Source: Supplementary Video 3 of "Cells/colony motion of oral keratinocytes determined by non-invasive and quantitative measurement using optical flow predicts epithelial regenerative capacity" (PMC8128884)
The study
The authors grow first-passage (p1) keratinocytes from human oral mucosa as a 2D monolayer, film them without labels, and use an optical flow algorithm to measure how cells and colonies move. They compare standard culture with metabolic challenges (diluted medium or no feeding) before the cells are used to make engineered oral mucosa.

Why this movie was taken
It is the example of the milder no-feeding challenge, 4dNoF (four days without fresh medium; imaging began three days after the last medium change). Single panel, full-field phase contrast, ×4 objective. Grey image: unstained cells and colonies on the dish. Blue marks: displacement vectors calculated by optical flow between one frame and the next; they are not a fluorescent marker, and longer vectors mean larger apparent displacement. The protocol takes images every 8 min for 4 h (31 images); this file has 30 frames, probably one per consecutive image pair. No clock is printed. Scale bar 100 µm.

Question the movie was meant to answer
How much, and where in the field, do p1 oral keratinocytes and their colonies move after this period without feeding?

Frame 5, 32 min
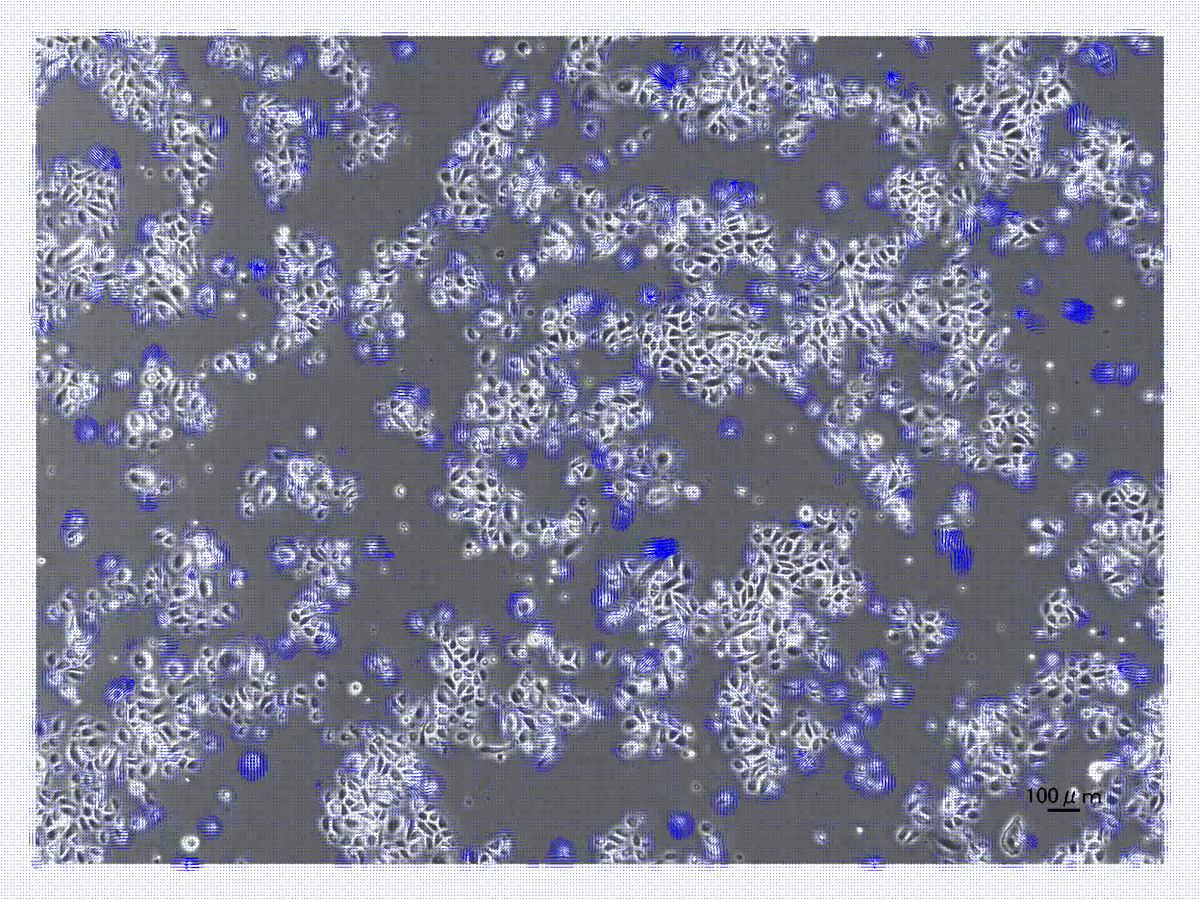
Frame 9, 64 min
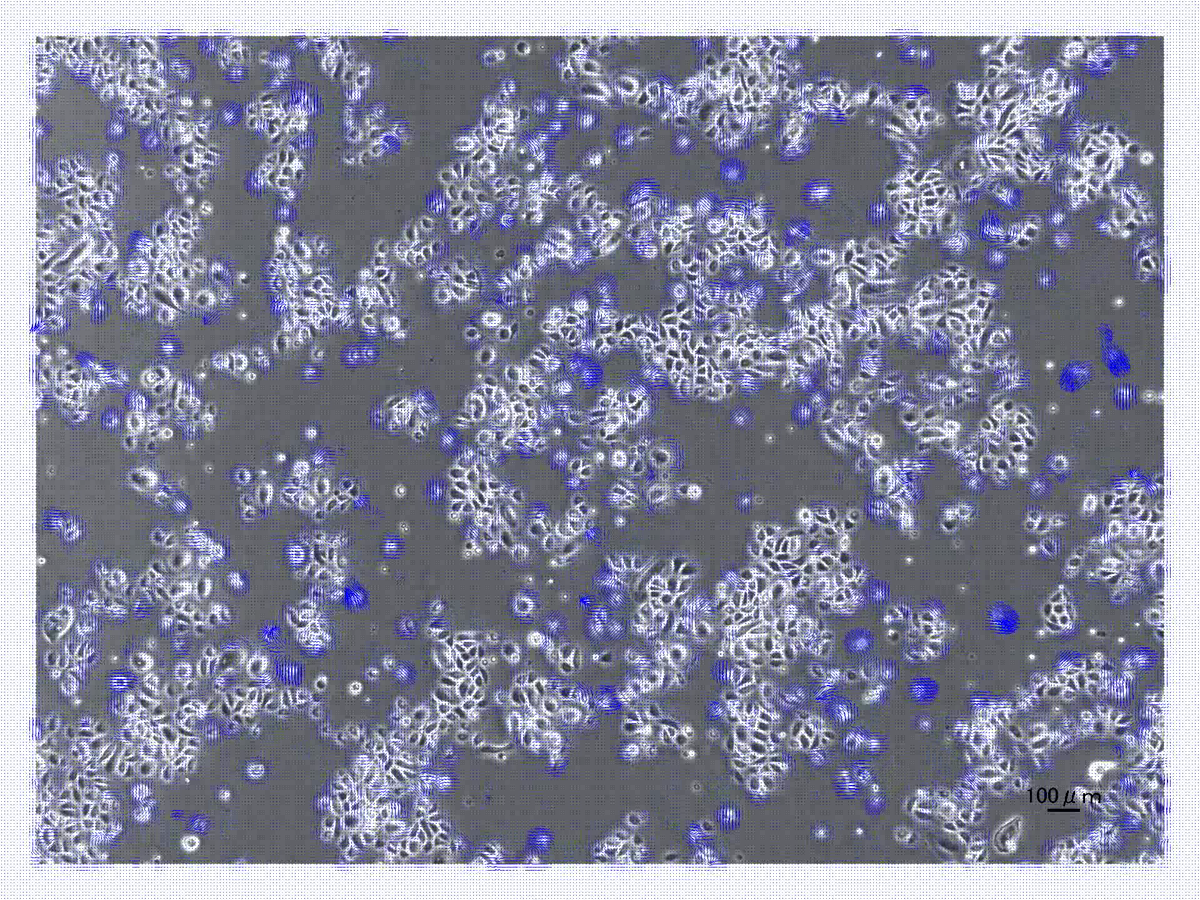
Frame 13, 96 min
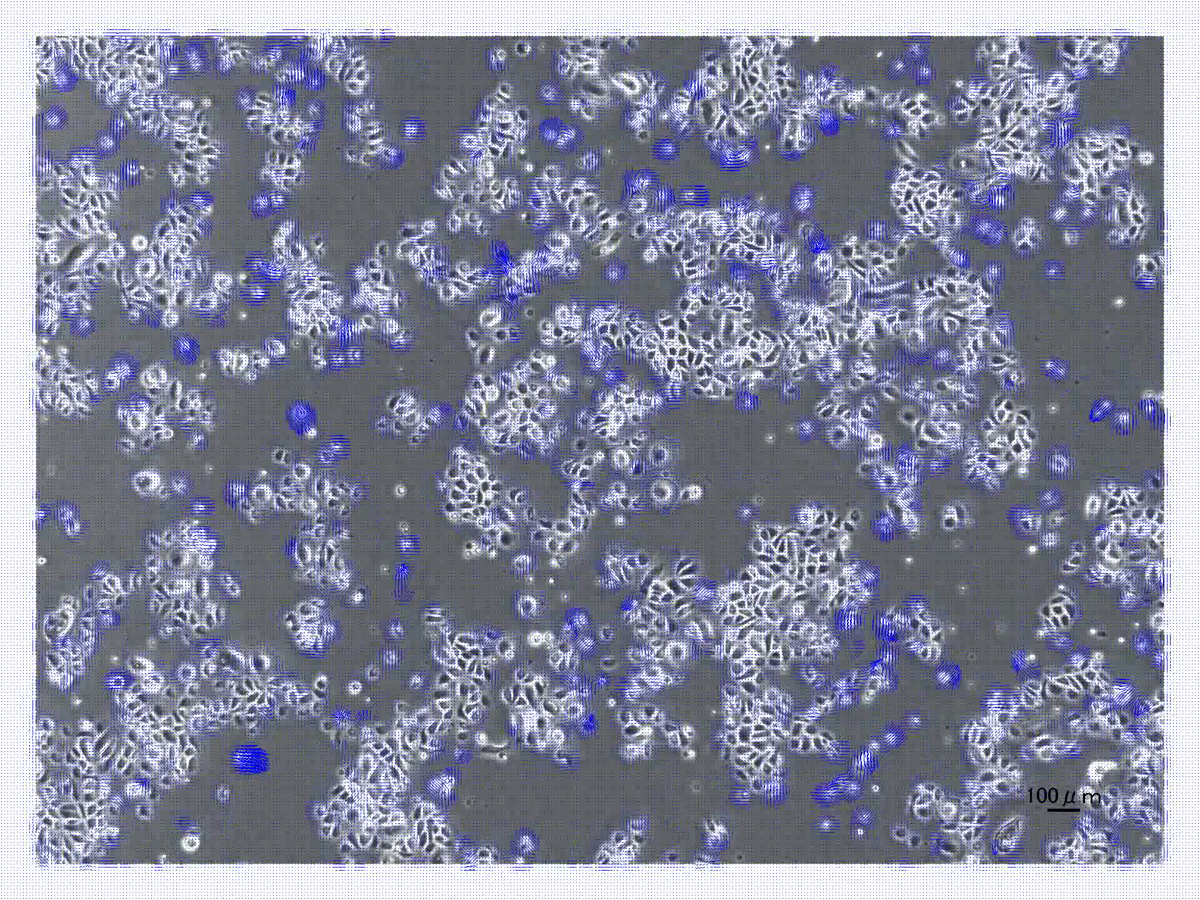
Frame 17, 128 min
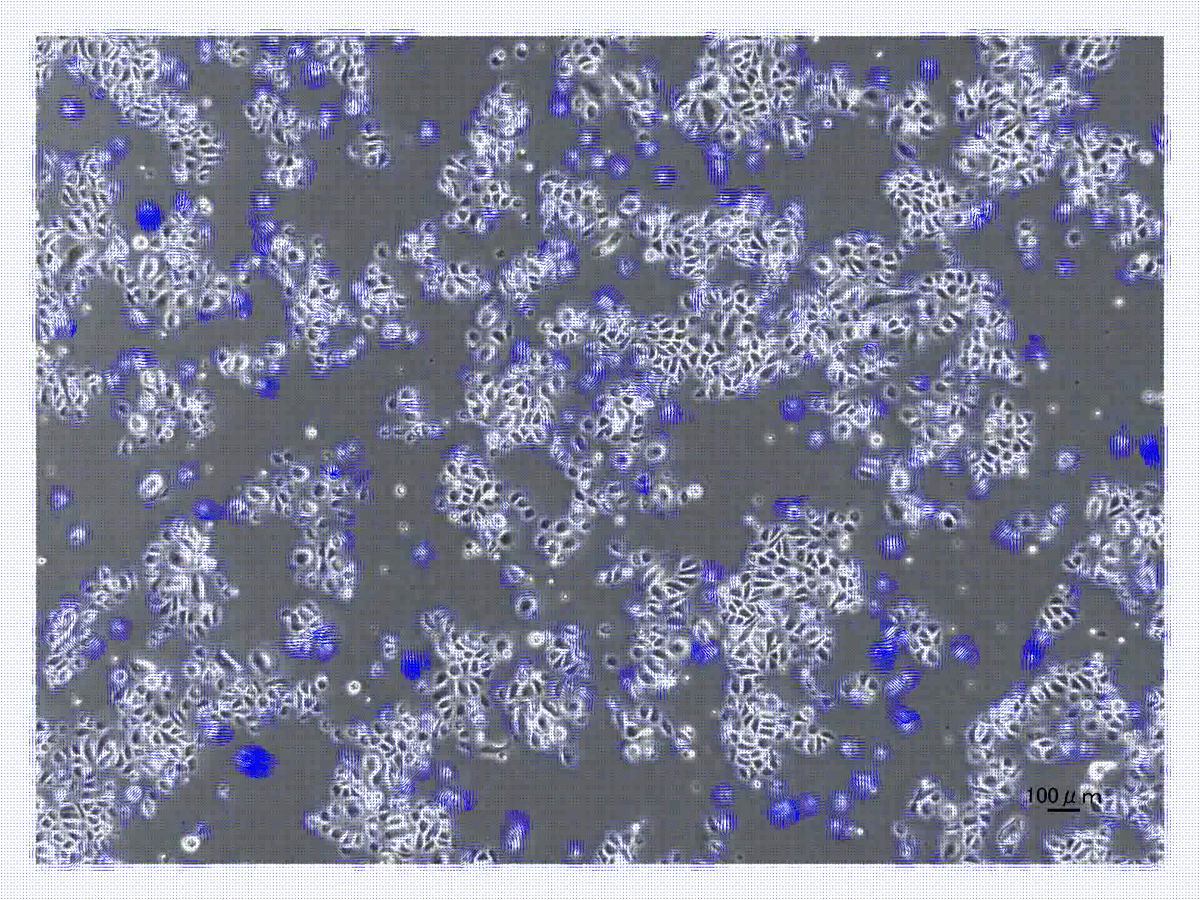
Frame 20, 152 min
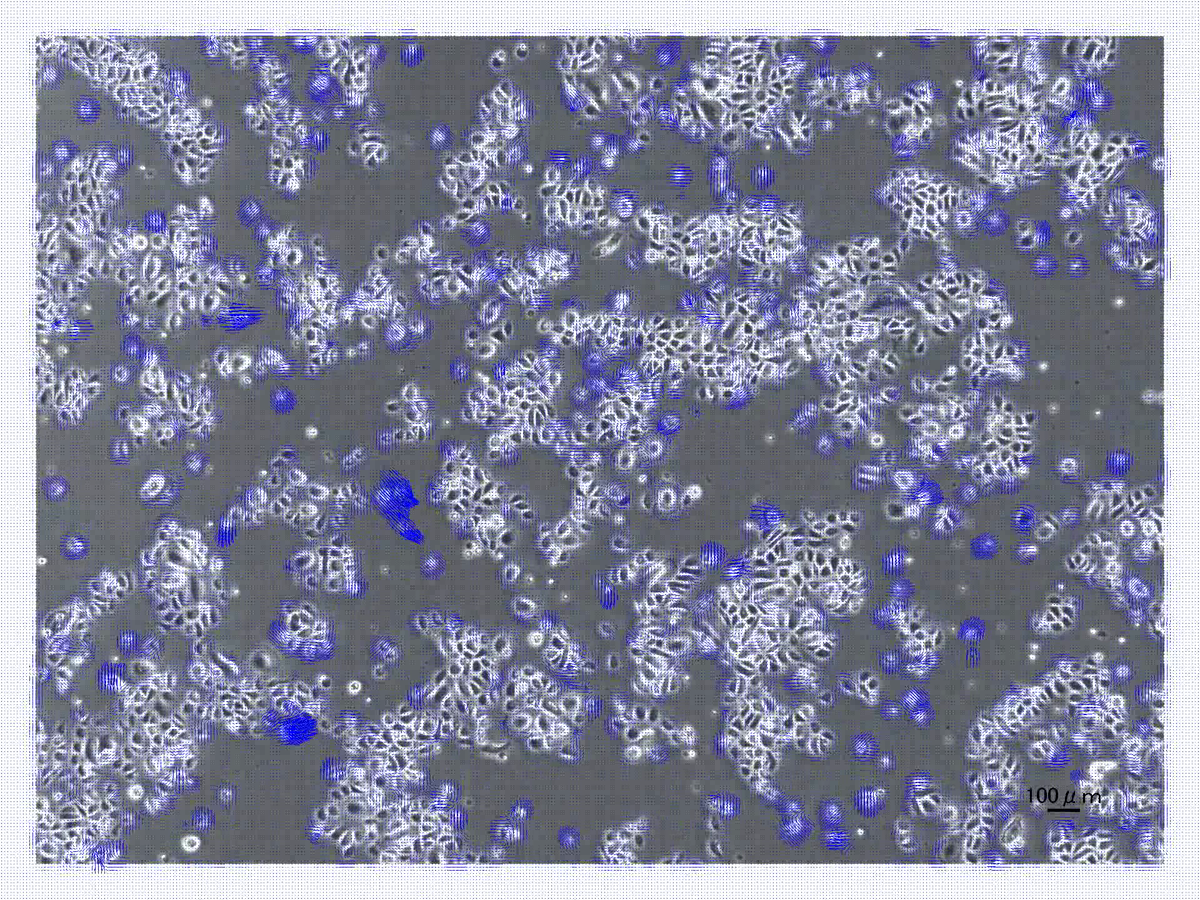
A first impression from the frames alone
Two speed regimes may coexist in the same field: slow steady crawlers and fast jerky travellers. Seen: a cell leaving the upper-left margin of the large lower-right colony moves only about 130-140 µm from 136 to 224 min (under 2 µm/min by eye), and the straight migrant crossing the central gap covers about 2-3 µm/min. Other lone cells make steps near a scale bar in one 8 min interval. All share one clock and one scale. Inference: an error in timing or scale would rescale every cell equally, so it cannot create the several-fold spread. The fast class may be a different mode, such as weakly adherent gliding, a differentiated or stem-like state, or partial detachment.

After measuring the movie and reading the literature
A few lone cells move unusually fast
In one unfed culture of mouth-lining cells most moving lone cells crawl at about 2 micrometres per minute, but at least five hand-checked objects travel at 5 to 7 (single steps up to about 12); whether they crawl actively or drift loosely is untested, and two slower fast cells with visible crawling edges occur in a fed culture.

First, what could not be tested. The claim of two regimes needs complete tracks of all lone cells in raw images, replicate dishes and markers. None exists here: the unfed movie carries arrows, there is one movie per condition, and the automatic tracker missed the largest fast cells. So frequency, cause and cell identity are open.

What is seen: most lone cells that move at all crawl steadily. After removing the arrows, which recovers the raw image well in the one movie supplied both ways (correlation 0.984), 67 of 69 mobile tracks have medians of 0.5-3.5 µm/min, overall 1.77, close to 1.92 in the fed dish. The first reader's slow cell runs at 2.4-3.0 µm/min in frames 22-26: an ordinary crawler.

Five hand-checked objects are truly faster. Four average 5.1, 7.2, 6.8 and 5.9 µm/min, with single steps to 11.7; a fifth moves at about 6.9 by my hand reading of a check. They pass debris that stays still, and the field does not drift. Timing, scale or stage error cannot make this several-fold spread, and mislinking is unlikely for these five.

Other parts fail. Four of four measured paths are directed (net/path 0.83-0.96), though speed varies. Fast and slow are not separated in space. Two of the five slow to 2.2-2.6 µm/min, so the regimes overlap. Mixture statistics rest on two tracks, one contaminated, and the fed movie prefers one component in linear speed.

In the raw fed movie two lone cells with a bright body and broad ruffling lamella move at about 4-5 µm/min among narrow neighbours at about 1.9 (one read by hand). This looks like active crawling and shows that starvation is not required for such cells. Whether the unfed objects are the same is inference; arrows hide their edges. Against it, all five end up further right and further down, and they are faster. Drift or rolling of weakly attached cells remains a serious rival, although simultaneous cells differ in direction and one turns back.

Large fast objects also occur in the 7dNoF dish, untracked.

The source, the only paper opened, averages motion over the cell area and, in the parts read, gives no single-cell speeds; Fig 4C shows long vectors on lone cells without comment. Searches found related work, not opened. I read this as motility heterogeneity of a known kind, worth raw-image tracking and staining, no more.

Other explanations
1. Loosely attached cells drifting, rolling or sliding by convection or tilt (about 30%). For: five of five net displacements have right and down components; compact bright look; D passes along or over a colony edge; F dithers. Against: D goes almost purely right while E at the same time goes down and first left; C turns left at frames 23-25; debris stays put; fed fast cells have lamellae.
2. A different cell type carried over from mucosa, such as an immune or dendritic cell or melanocyte (about 15%). For: rarity, fed lamella, speed. Against: nothing decisive; no marker.
3. Mislinking or arrow artefact (below 5% for A-E). Many isolated large automatic steps ARE suspect: the fed raw movie has 19 steps above 5 µm/min but no sustained run; one 20xPBS run nets 0.3 µm/min and one Video 6 run nets 2.4.
4. One continuous distribution. Not excluded. Main movie BIC prefers 2 components in linear speed (169 v 209) and 3 in log speed (103 v 108), but this rests on two fast tracks, one contaminated. Fed raw prefers one component in linear speed (171 v 185) and only weakly two in log (72 v 77).

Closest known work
Nearest paper opened: PMC8128884 (the source), same cells and movies. Same: it shows motion vectors, longer on lone cells in Fig 4C. Different: it gives field averages only; single-cell speeds, the fast objects and the fed lamella cells are what is left as additional here. Seen only as search abstracts, not opened, so not a novelty test: PMC6904747 (keratinocyte stem cell colonies have higher locomotion, colony level, feeder cells); PMC10392064 (oral keratinocyte motion depends on EGF/EGFR, same group); PMC5039689 (fan-shaped keratocytes highly motile; another cell system, a lead only). Four searches showed no exact match.

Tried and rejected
Blue intensity as a speed readout for fast cells: rejected, the flow paints ghost patches at old and new positions. Automatic tracking for counting the fast class: found A and parts of B and C, missed D, E and both fed lamella cells, so its zero counts elsewhere are not evidence of absence. Speed against size or brightness among crawlers: main not significant (rho 0.33, p 0.06; 0.22, p 0.22); fed brightness rho 0.40, p 0.008, fed size none. Discarded: seeds for C and 'slow3' in a check, the C panels in a check, the first fed automatic track in a check, the 20xPBS fast track. A first tracking run gave no output. Not run or not possible: complete unbiased tracks of all lone cells in raw 4dNoF images (only an overlay exists), marker staining, an adhesion or flow test, replicate dishes.

